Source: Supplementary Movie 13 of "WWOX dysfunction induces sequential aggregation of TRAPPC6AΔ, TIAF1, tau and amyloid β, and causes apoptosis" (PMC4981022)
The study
The authors express fluorescently tagged TPC6AΔ, an isoform of a vesicle-trafficking protein, with WWOX or pieces of WWOX in cultured cells, and use time-lapse fluorescence and FRET microscopy to follow where the proteins go, whether they bind, and what happens to the cells.

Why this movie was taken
It most likely belongs to a set of COS7 cells (monkey kidney fibroblasts) transiently overexpressing TPC6AΔ and SDR/D3, the C-terminal part of WWOX, and treated with TGF-β1 (5 ng/ml in the methods). The movie has no caption of its own and the paper numbers its videos inconsistently. Single panel, one channel shown in green; the tags used are ECFP and EYFP, but whether green here is TPC6AΔ, SDR/D3 or the FRET signal is not stated. The printed clock appears to be minutes:seconds, from 00:42 to 1170:42 (about 19.5 h), about 30 min per frame over 40 frames. Scale bar 0.02 mm (20 µm).

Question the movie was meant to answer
Under TGF-β1, how do the green signal, its distribution and the cells themselves change over time, if at all?

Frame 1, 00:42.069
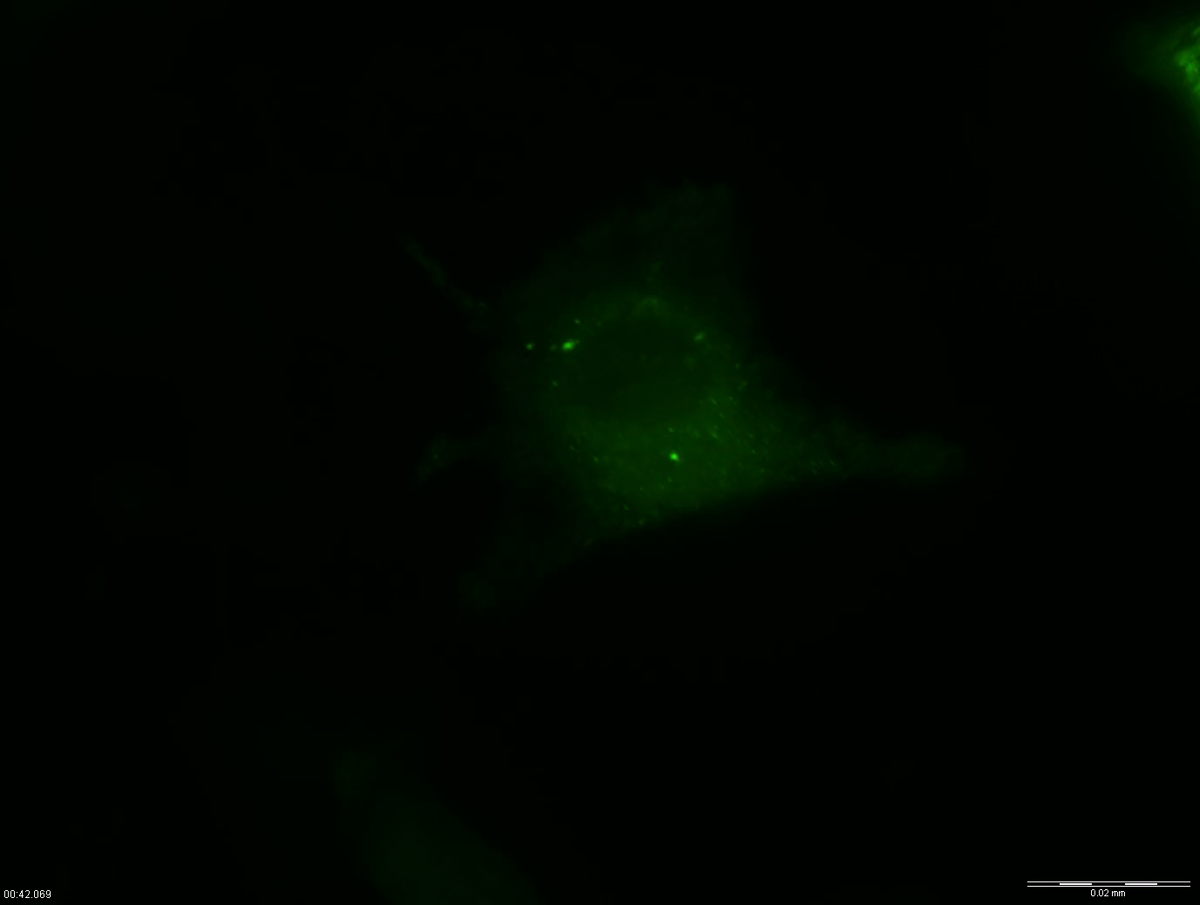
The central COS7 cell is a fibroblast transiently expressing a tagged protein, TPC6AΔ or SDR/D3. The signal is more probably directly excited EYFP than FRET: companion recordings of this field, one probably ECFP, show no dim nucleus, and a raw FRET channel should carry some of that light. TRAPPC6A normally belongs to the TRAPP complexes, which tether transport vesicles around the Golgi. In earlier work, TGF-β1 separated TPC6AΔ from WWOX, after which TPC6AΔ aggregated and activated caspase 3 (PMC4414138); WWOX's C-terminal tail binds it and restrains polymerization, and TPC6AΔ can shuttle between nucleoli and mitochondria in 40-60 min (PMC4650446), fast enough for half-hourly frames to miss steps. The experiment asks whether TGF-β1 makes the tagged protein relocate, accumulate or cluster, and whether the cells stay healthy.

At the start the cell looks alive and adherent: it is spread over roughly 70 µm, with several tapering processes and no rounding or blebbing. The protein is mostly diffuse in the cytoplasm, strongest beside the nucleus, where the cell is probably thickest and Golgi and endosomes often gather. The nucleus holds less signal and shows as a dim oval. Small puncta surround it, a few of them much brighter; these could be vesicles or early aggregates, which one frame cannot separate. Neighbours range from much brighter to barely detectable, as expected from uneven plasmid uptake.

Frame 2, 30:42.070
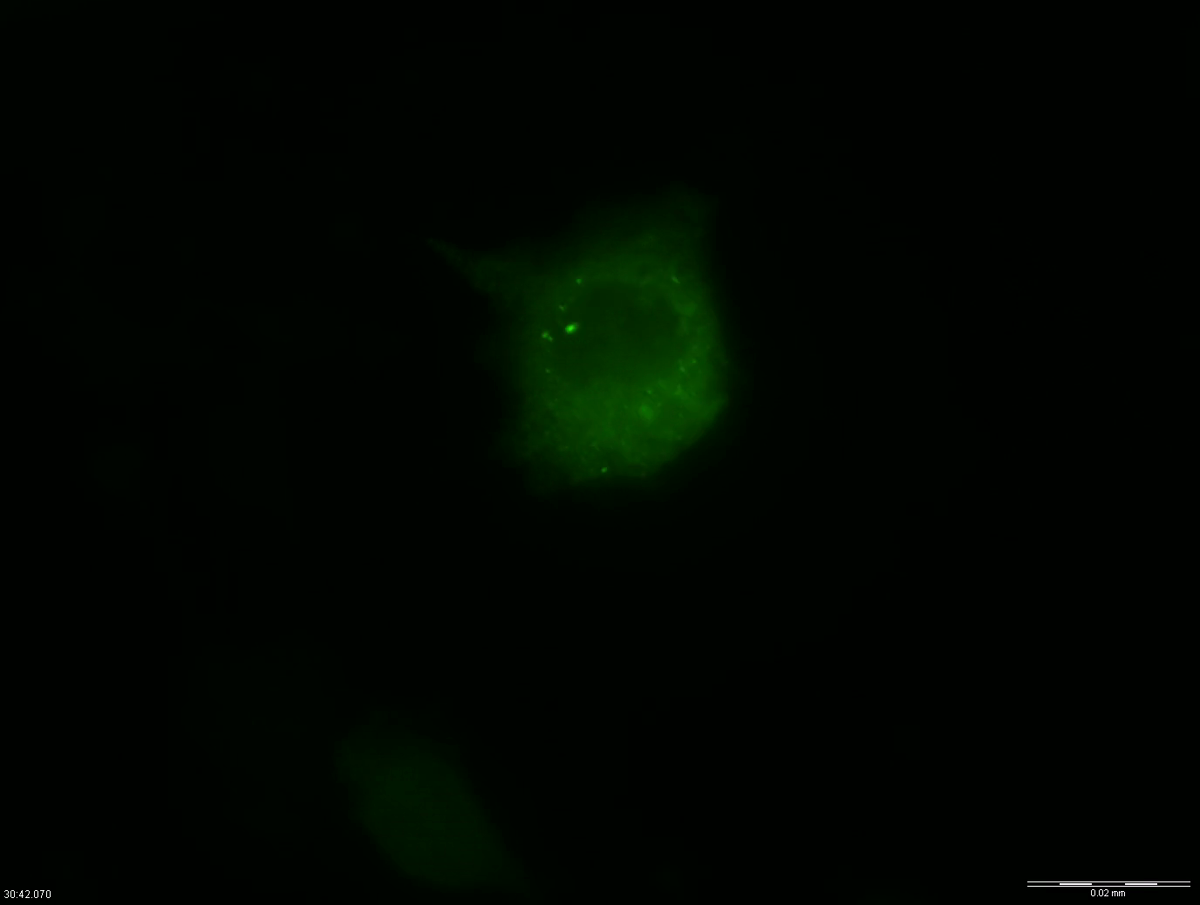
The central COS7 cell contracts, pulling in most of its processes within half an hour. The long process opposite the one still attached withdraws nearly 30 µm, so its span falls from about 70 to 35 µm. That pace suggests adhesions releasing under actomyosin tension. TGF-β1 can activate RhoA within minutes in other cells, but handling, temperature or light stress could do the same. The bright neighbour leaves the field and the dim one looks more compact, which hints at a shared cause, though stage drift may contribute.

The cytoplasmic signal brightens, probably mostly because the same protein now sits in a thicker, smaller cell; new synthesis or more FRET cannot be excluded. The nucleus stays a dim, intact oval, so there is no sign of nuclear entry. A bright punctum beside it probably persists, while small puncta are harder to resolve through the thicker cell, giving no clear evidence of new aggregation. Without blebbing or fragmentation, this is retraction, not demonstrable death.

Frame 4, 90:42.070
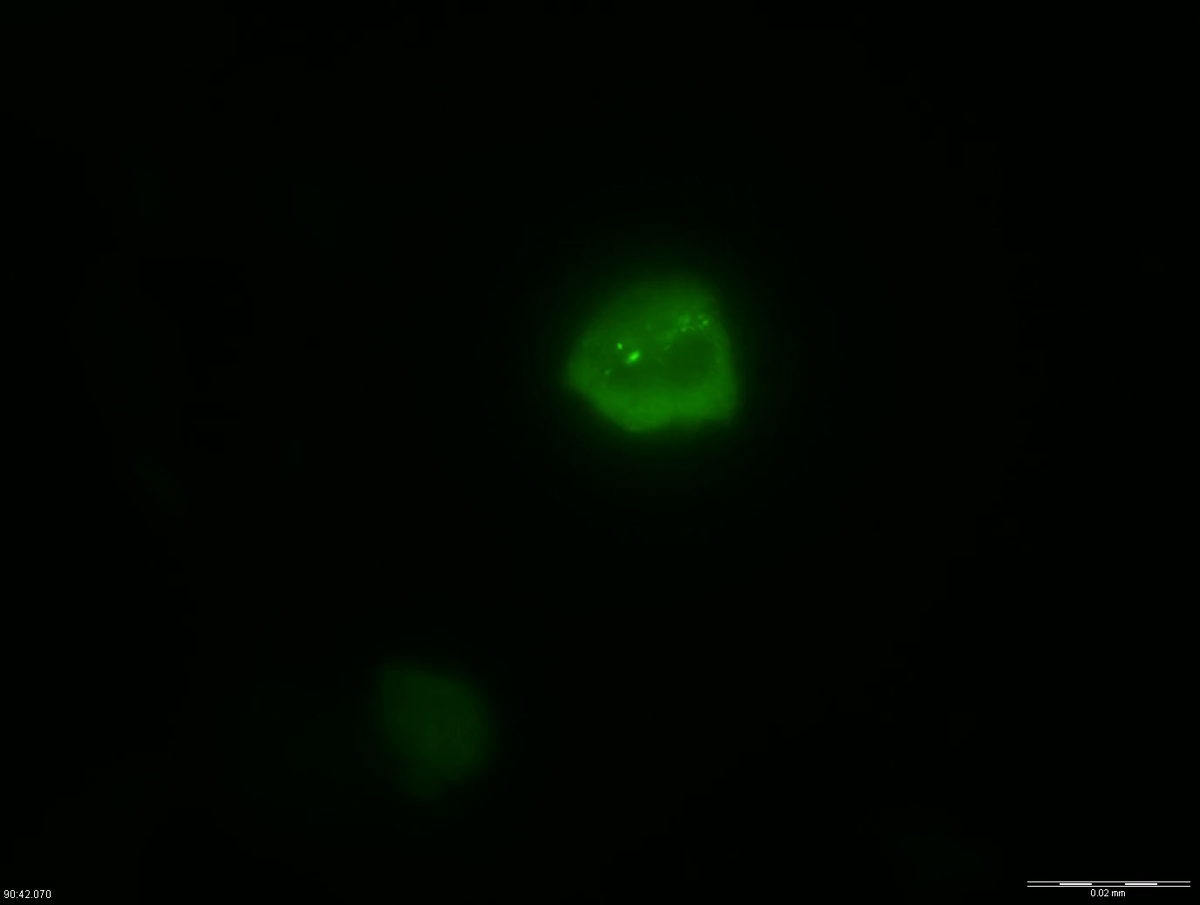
The central COS7 cell finishes collapsing its spread body, mostly in the first half of this hour. Its last process withdraws, and its footprint shrinks from about 28 by 38 µm to just over 20 µm across. It first becomes nearly round, then angular, so a few adhesions probably still hold it under cortical tension. The dim neighbour also shortens and compacts, which strengthens the case for a shared cause, such as TGF-β1 or imaging stress, and suggests that strong tagged-protein signal is not required.

The signal brightens in both cells, as expected if the protein is packed into thicker cytoplasm. A dim oval persists in the central cell, so the nucleus probably still excludes much of the protein, which argues against mitotic rounding. The large punctum beside it persists, and small puncta now crowd on the nucleus's other flank. Retraction could have gathered them there, so new aggregation is unproven. Early apoptotic shrinkage is possible, but neither cell shows blebbing or fragmentation.

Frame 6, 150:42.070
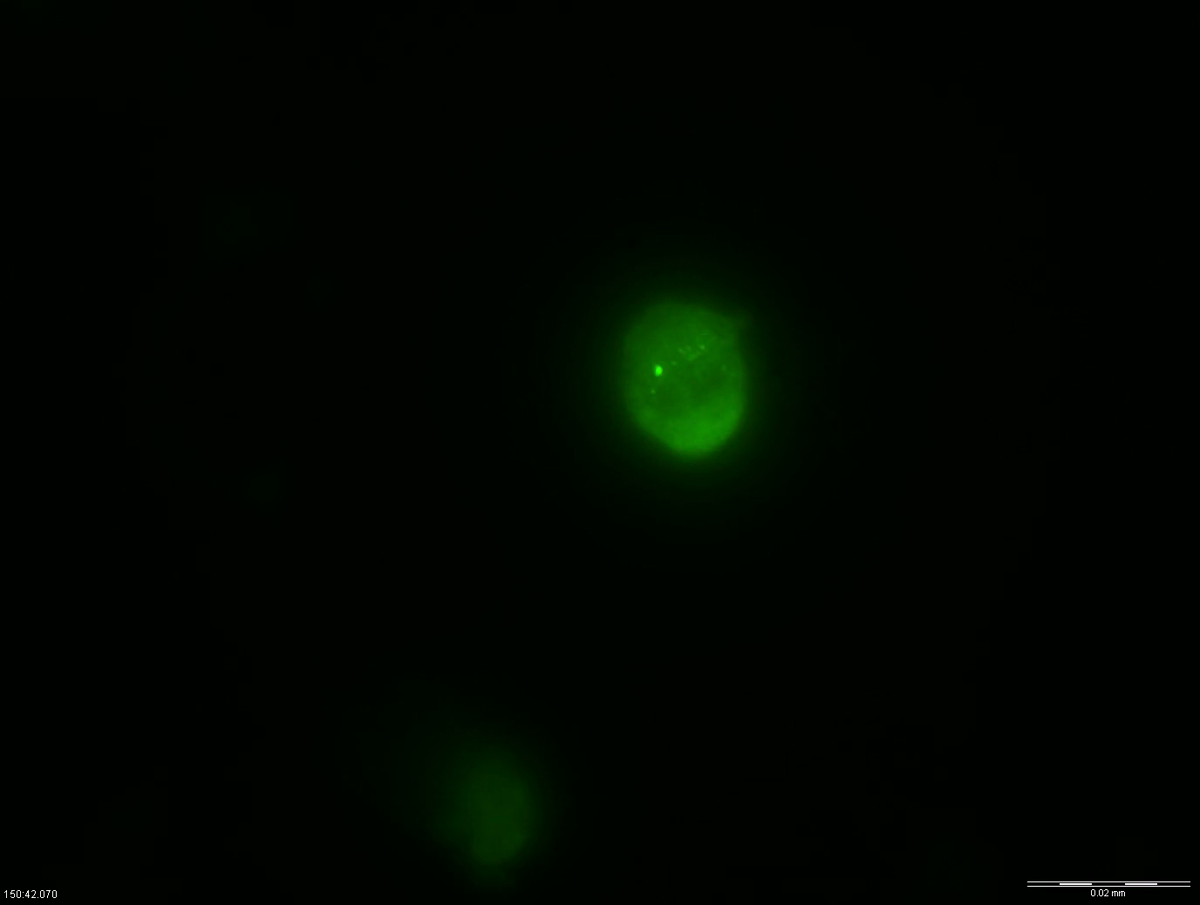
The central COS7 cell keeps rounding up and probably loses more of its remaining adhesions, because its angular outline becomes a smooth oval about 15 by 19 µm. Its pointed corner beside the large punctum survives the first half hour and disappears in the second, leaving one small corner on the opposite flank. Cortical tension then probably sets its shape. Without blebs or fragments, the cell could be poorly attached or in early apoptotic shrinkage.

A small punctum moves up against the large one, and by the end only one compact bright spot is resolved. This could be fusion of vesicles, coalescence of aggregates or mere overlap. The puncta on the nucleus's other flank grow fainter, so general aggregation is not evident. The nucleus also stands out less, probably because cytoplasm overlies it in the thicker cell, though some nuclear entry is possible.

The dim neighbour shifts about 12 µm, most of it in the second half hour, and ends about 5 µm farther from the central cell. It also comes to overlap a much fainter, flatter cell beside it, seen here as a hazy flank and more clearly in the companion recordings. Loose attachment, or being moved by this contact, therefore explains the shift better than rear retraction in directed migration.

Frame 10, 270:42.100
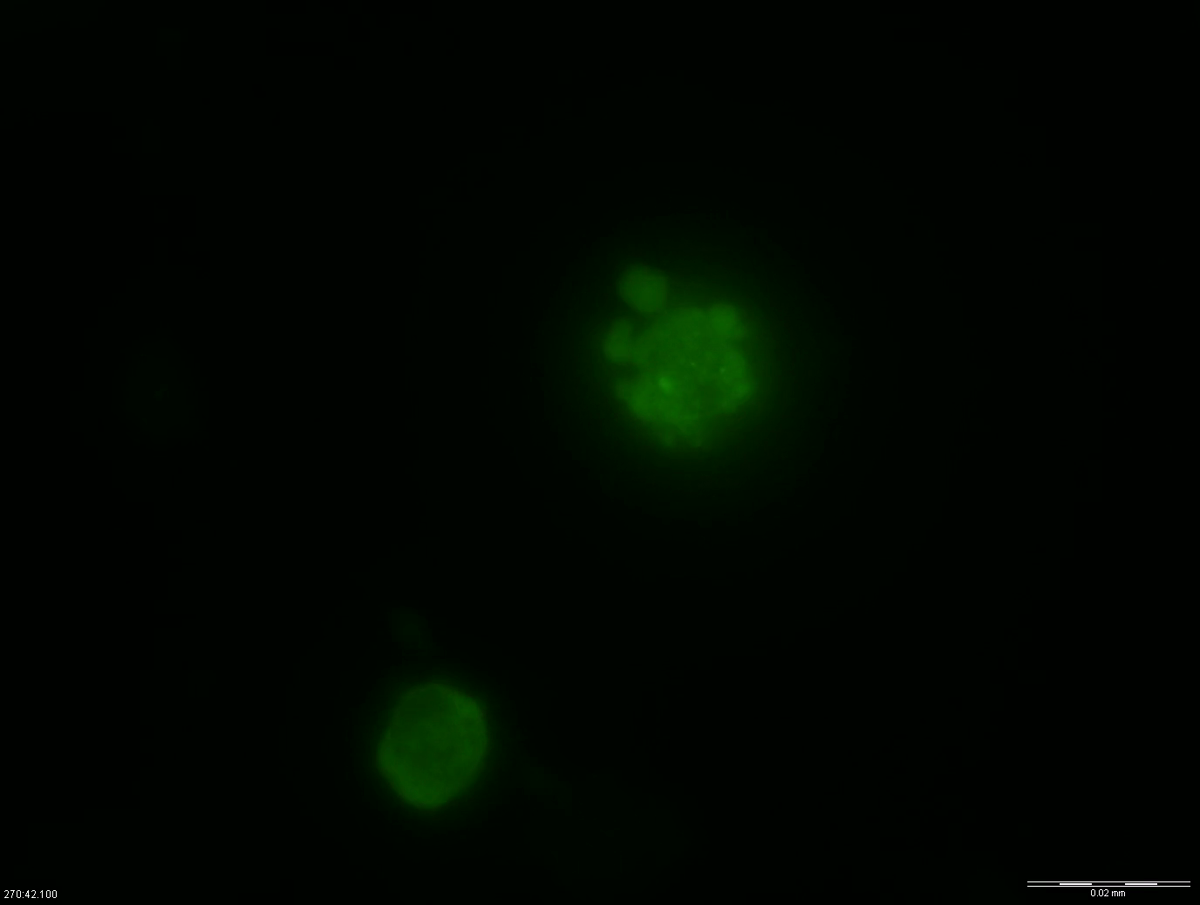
The central COS7 cell moves from rounding to blebbing, so apoptosis is now the leading explanation, though this movie has no death marker to prove it. It stays compact, briefly squarish, through the first hour. Its edge then roughens, and in the last half hour lobes bulge out, the largest about 5-6 µm across and nearly separate. In other cells, caspase-cleaved ROCK1 drives such blebbing through actomyosin contraction (PMC11139034). Blebbing alone does not prove death: stressed neuronal cells can recover from it (PMC10329692).

The blebs contain the tagged protein, so much of it is probably free to flow with the cytosol. Total light from the cell barely changes as its mean brightness falls, so dispersal over a larger outline and defocus explain the dimming of the body and large punctum better than leakage; wholesale aggregation is not apparent. The nucleus also loses its dim outline, perhaps through overlying cytoplasm or nuclear breakdown.

The dim neighbour and the very faint cell swap sides: the faint cell lies behind the neighbour at 180:42 and on its opposite flank by 210:42. The neighbour then moves back and rounds to about 14 by 16 µm without blebs. Both are therefore probably held loosely, and their contact may move them.

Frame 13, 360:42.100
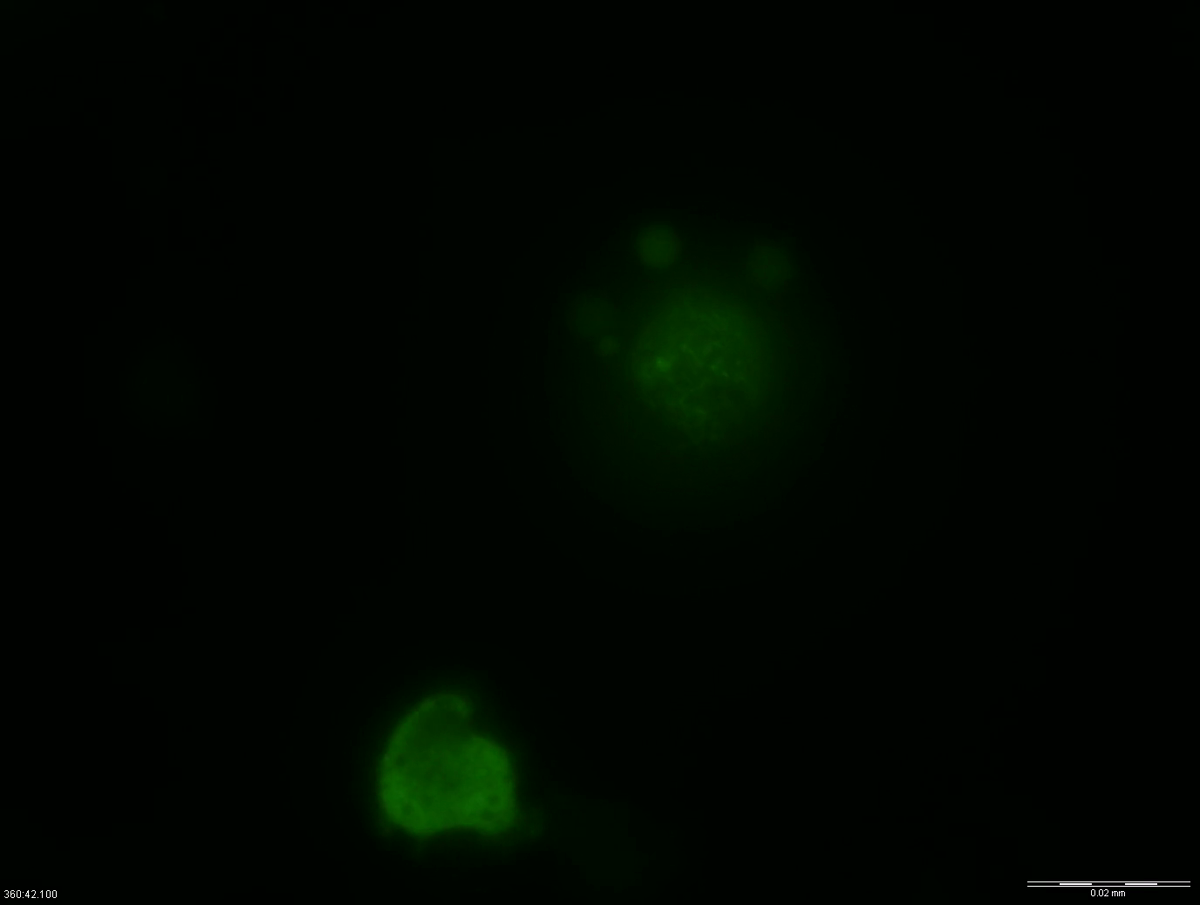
The central COS7 cell dies, most probably by rupture of its membrane. Within the first half hour its dynamic blebs give way to three or four round bodies, its mean signal falls by about half and its total light by about a quarter. The arrangement then stays nearly frozen for an hour. A transmitted-light movie of the same field shows why: the cell loses its refractile edge in that same half hour and becomes a flat, granular ghost beside thin-walled, empty-looking spheres. Lysis lets soluble protein escape, while bound or enclosed protein stays; the large punctum persists in this remnant. This could be secondary necrosis after apoptosis or direct necrosis, and neither is marked here.

The neighbour diverges: it widens from about 13 by 15 to 17 by 17 µm, gaining corners, a concave edge and finally a hooked lobe around a notch. The corners and concave edge fit partial re-attachment. The notch lies where small, nearly unlabelled round bodies sit against the cell in transmitted light, so it is probably an indentation or cover rather than a protrusion. Its total light rises by more than half despite the larger footprint, so packing cannot explain the gain; synthesis is likely, with stronger FRET less so. Small dark spots, probably vacuoles, exclude the protein, without obvious aggregation.

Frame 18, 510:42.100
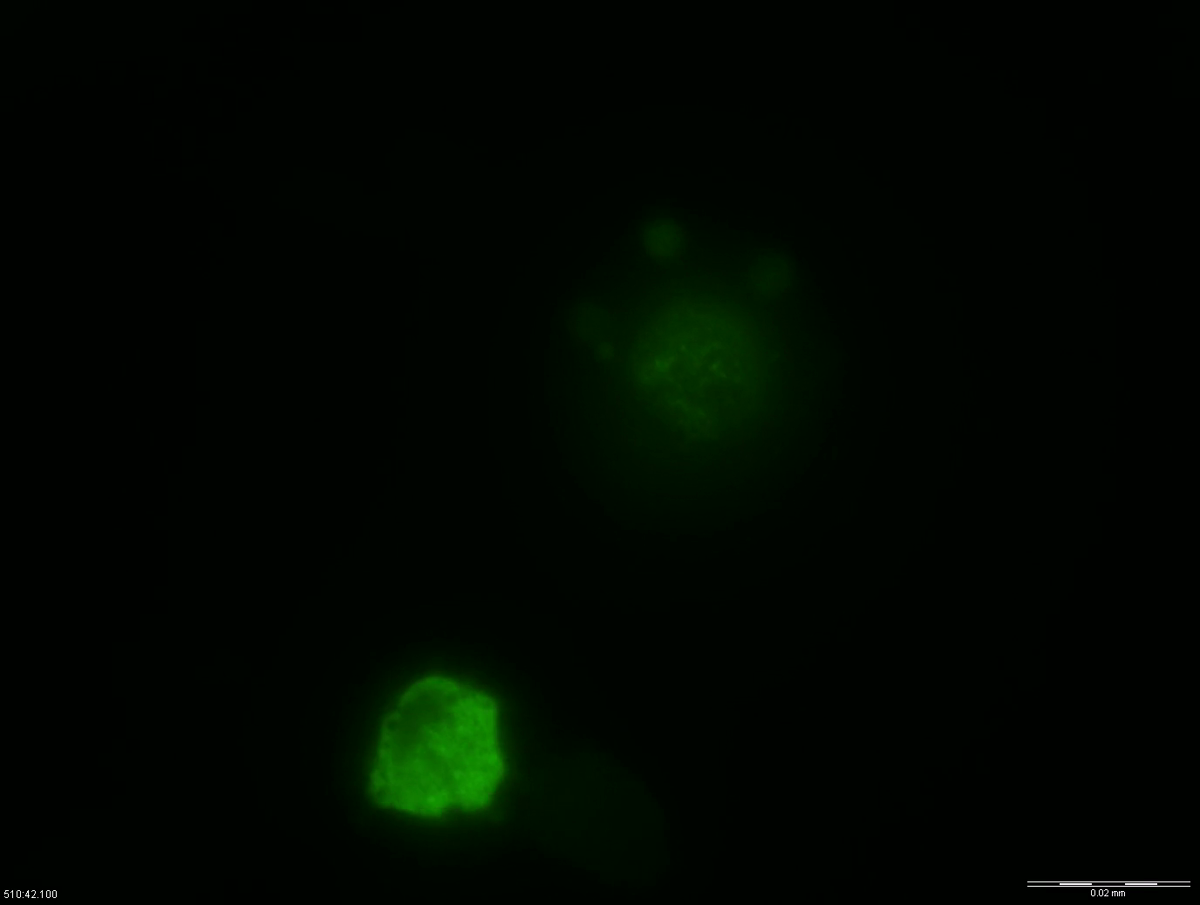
The surviving neighbour stays alive and keeps remodelling its cortex, but does not respread. Its notch shifts and closes within the first hour, then corners come and go while its footprint holds near 17 µm. Shifting tension on a few adhesions is probable, so re-attachment has stalled rather than progressed.

Its signal rises steadily through the whole interval, its total light by about 60%, while the dead cell's slowly declines, which argues against a field-wide illumination change. With a steady footprint, continued synthesis is the simplest explanation. The companion channel, probably ECFP, also brightens in this cell, whereas a rise due only to FRET should dim the donor. The protein stays cytoplasmic: an off-centre dim oval becomes distinct and then blurs, and transmitted light shows the nucleus, with its nucleolus, on that side. One bright punctum appears at 480:42 and is lost half an hour later, so lasting aggregation is not shown.

The central cell's remains and round bodies barely move, supporting death. Its large punctum shines again before fading, so focus probably contributes. The very faint cell, now on the survivor's far side, becomes easier to see, perhaps through expression or focus.

